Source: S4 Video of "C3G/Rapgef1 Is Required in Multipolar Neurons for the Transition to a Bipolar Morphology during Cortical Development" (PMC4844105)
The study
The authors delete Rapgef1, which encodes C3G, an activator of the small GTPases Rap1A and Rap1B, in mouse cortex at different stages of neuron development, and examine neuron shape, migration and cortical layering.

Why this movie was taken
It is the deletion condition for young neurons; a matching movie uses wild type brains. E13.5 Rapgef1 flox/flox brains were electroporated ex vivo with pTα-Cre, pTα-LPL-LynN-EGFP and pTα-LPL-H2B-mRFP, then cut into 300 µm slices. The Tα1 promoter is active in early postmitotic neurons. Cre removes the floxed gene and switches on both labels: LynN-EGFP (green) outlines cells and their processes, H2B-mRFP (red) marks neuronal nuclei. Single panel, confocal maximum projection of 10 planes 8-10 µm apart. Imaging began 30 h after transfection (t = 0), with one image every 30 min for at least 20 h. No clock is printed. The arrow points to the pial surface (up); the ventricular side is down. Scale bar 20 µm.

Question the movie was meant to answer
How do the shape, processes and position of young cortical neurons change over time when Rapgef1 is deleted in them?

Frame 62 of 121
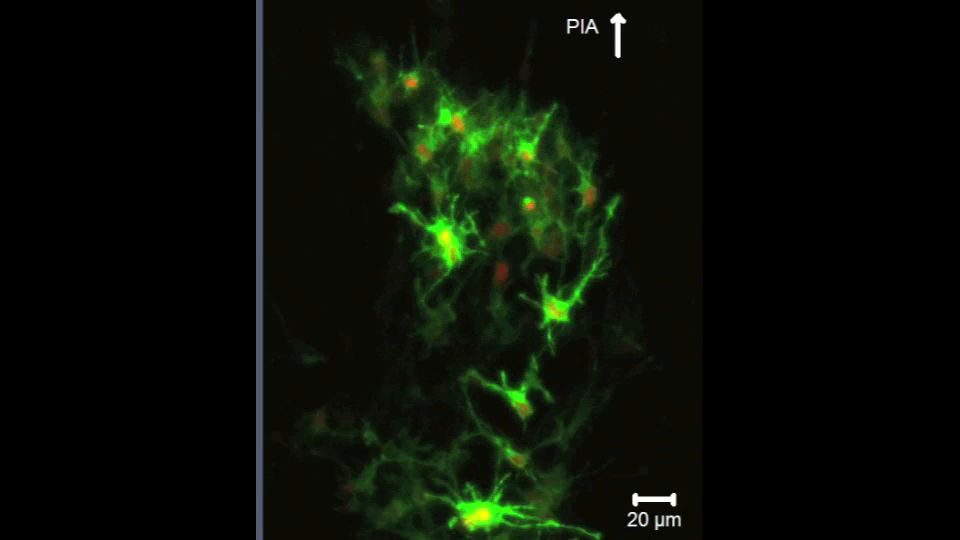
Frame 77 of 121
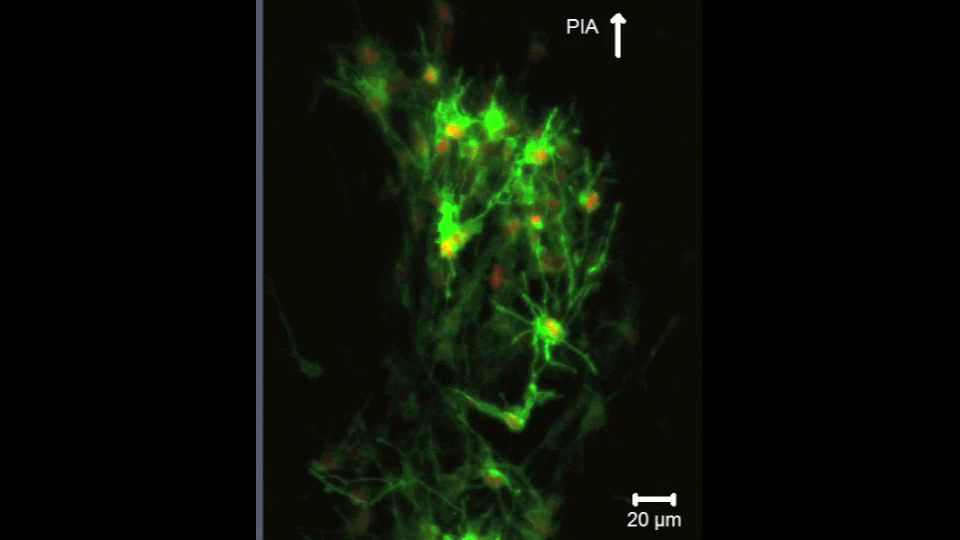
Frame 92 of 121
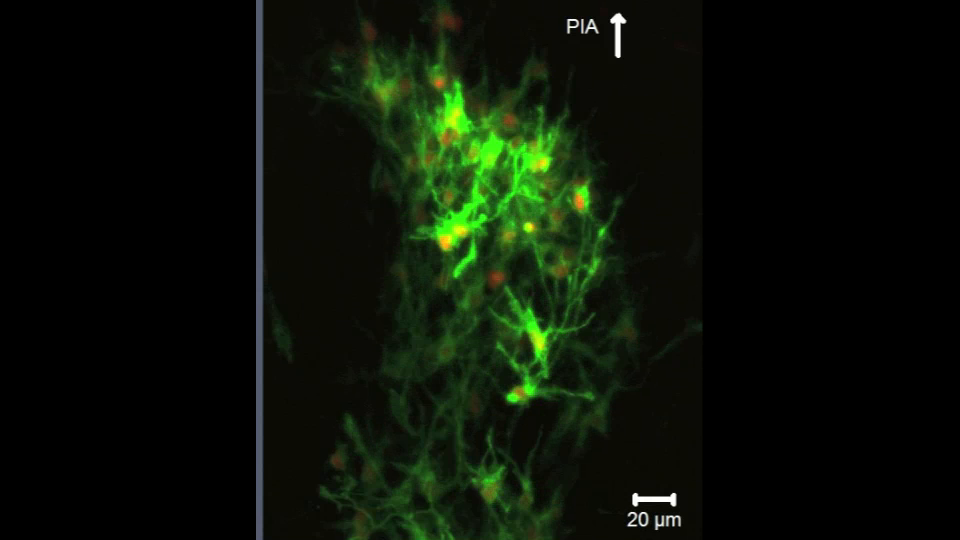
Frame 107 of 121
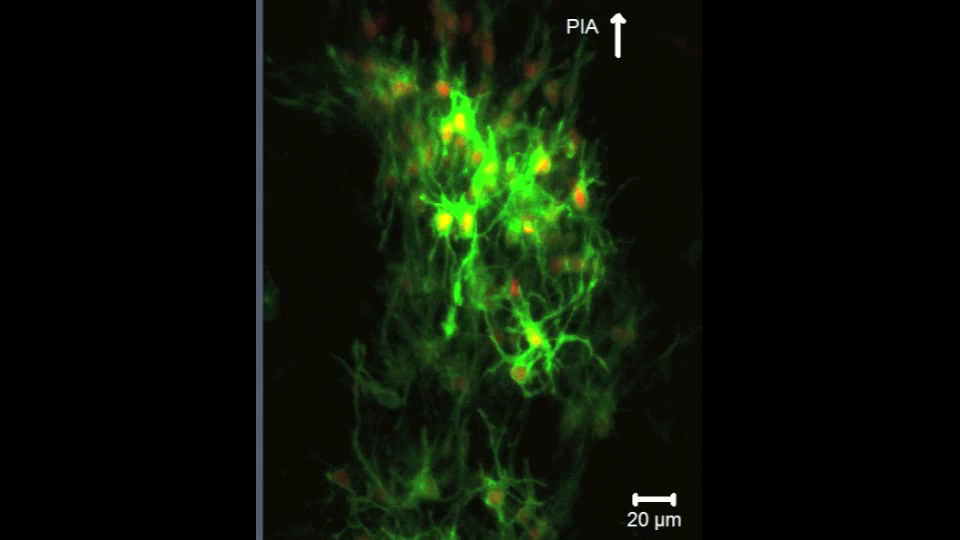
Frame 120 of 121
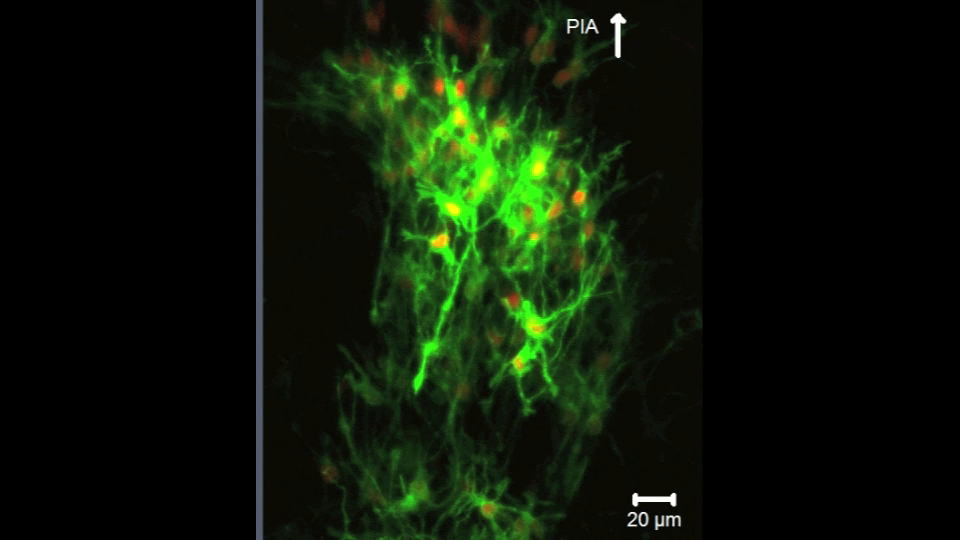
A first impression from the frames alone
Two bright neurons contact, step toward each other in the same interval, then stay docked. The frames show the lower-group neuron's arm reaching the isolated neuron's ventricular branches (69-79). Between 79 and 82 its soma jumps about 15 µm toward the pia along that arm. In the same interval the isolated soma steps about 7 µm toward the ventricle, more than the nearby mid-gap nucleus shifts (about 2 µm). Soma separation falls from roughly 48 µm (77) to 25 µm (82) and about 18 µm by 107-120. The earlier notes treat the jump as a one-cell translocation and put the isolated soma's shift partly down to drift. Inference: the contact may carry tension and pull both cells, so bright neurons may use each other as substrate instead of advancing radially. An earlier apparent contact in 52-58 involves the same partners.

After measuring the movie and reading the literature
Two neurons approach together; pulling not shown
In one half-hour step a young neuron's cell body jumped about 15 µm up its own arm, which overlaps a neighbour, while the neighbour's nucleus slid about 7 µm towards it; the neighbour's measured branches stayed put, so one cell hauling the other is not supported, although the shared timing is unexplained.

Two things cannot be tested here: whether the cells touch, because the movie is a projection of planes 8-10 µm apart, and whether any contact carries force. All claims below concern one pair and one event.

The joint step is real. The 121 frames contain 49 distinct images, so frames 77 and 80 are consecutive 30-min time points. Between them the lower neuron's nucleus moves 14.8 µm up its own arm and the isolated neuron's nucleus moves 7.0 µm towards it, with separation falling from 46.6 to 25.4 µm. Drift is about one pixel. Each is that cell's largest towards-step in 29 intervals.

Pulling is not supported. In the isolated neuron the nucleus moved (-9,+10) px, while its ventral elbow moved (-1,+1) and its right pial dendrites (-2,-1); the cell-body centroid moved 3.2 µm, mostly sideways. So mainly the nucleus moved. The lower neuron shows an extended arm, a jump, and a bulb and trailing process left behind, as translocating neurons do. Overlap had been visible hours earlier with no approach. The pair then drifted apart to 29.4 µm and closed to 18.0 µm by the lower cell's movement alone. Outside the event their movements do not rise together (r = -0.28).

Some results go against an ordinary reading. The nuclear slide within the isolated cell, 5.1 µm, is the largest of 22 intervals, so it is not routine for that cell. Its body did shift a little. An anchored branch could carry force without moving. A random match of the two record steps has odds of about 1 in 29, and the event was chosen because it was striking. I therefore lowered coincidence to about 68% and keep contact signalling (17%) and tension (10%) open.

Repeats are unclear. By eye I saw no reciprocal step in the 3 other movies. An automatic search listed 2, 7 and 0 mutual steps of at least 5 µm in S1, S2 and S3, but it is unchecked and missed the known event, so it settles nothing. In wild type S1, one neuron jumps about 29 µm over three intervals towards labelled cells whose nuclei hardly move: one example, not a rate. Nothing here ties the event to Rapgef1 loss.

Fig 7B shows these cells getting closer at 12, 16 and 20 h, undescribed in the passages read; S8 has no dynamics. The nearest paper opened, PMC11790904, links process stretch to the same cell's soma jump. What remains new is one partner's simultaneous nuclear step.

To decide: denser time and z sampling, unlabelled fiducials, arm cutting, and checked approach counts in both genotypes.

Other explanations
(1) Tension pulls both cells: about 10%. For: simultaneous, aligned steps; soma centroid shift 3.2 µm. Against: measured processes stay within about 2 px; earlier overlap without approach; one-sided approach at 97-102. Not excluded: an anchored branch can carry force without moving, and sampling is every 30 min.
(2) Contact-triggered signalling or adhesion moves both nuclei towards the contact without hauling: about 17%. For: aligned timing, unusual nuclear slide, fixed branches. Against: one event, contact unproven, no confirmed repeat.
(3) Drift, focus or splice artefact: about 3%. Regional drift at most 1 px.
(4) Wrong nucleus identity at frame 80: about 2%. Arm, bulb and nucleus look continuous over 77-82.
(5) Overlap at different depths: compatible with the best explanation; not testable here.

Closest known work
Nearest opened: PMC11790904 (passages): stretch of the leading process raises membrane tension and triggers translocation of the SAME cell's soma. Same: soma jump after process extension. Differs: olfactory interneurons; no partner moved in the passages read. Left as new: only the near-simultaneous nuclear step of an overlapped partner, seen once.
PMC4231986 (passages): multipolar neurons move erratically up, down and sideways; no paired approach in the passages read.
PMC7523180 (passages): N-cadherin contacts with radial glia as probable traction sites for nuclear movement; glia, not a labelled neuron.
PMC7644909 (passages): neuron-neuron adhesion rises at the end of migration; packing, not pairwise steps.
PMC4844105 (source): same cells, not discussed.
PMC7527468 and PMC3904877: search results only, not opened. A search for somata drawn together by neurite contact gave nothing relevant.

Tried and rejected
Drift as cause of the isolated step: rejected for 77-80, though much of the slower ventral shift in 47-77 is shared by tissue. First lower track: rejected, stuck to the bulb. Repeated frames: removed. General attraction between labelled nuclei in the main movie: not found, 21 mutual towards against 32 mutual away at >=2 µm of 3,867 pair-intervals; weak, because that search missed the known event. S1 and S2 had more towards than away at >=2 µm (45 against 26; 55 against 45), from unchecked links among overlapping, non-independent pairs, so no conclusion is drawn. Nucleus-step pool: 1.9% of 648 steps >=6.9 µm, capped at 20 px and including the isolated nucleus.

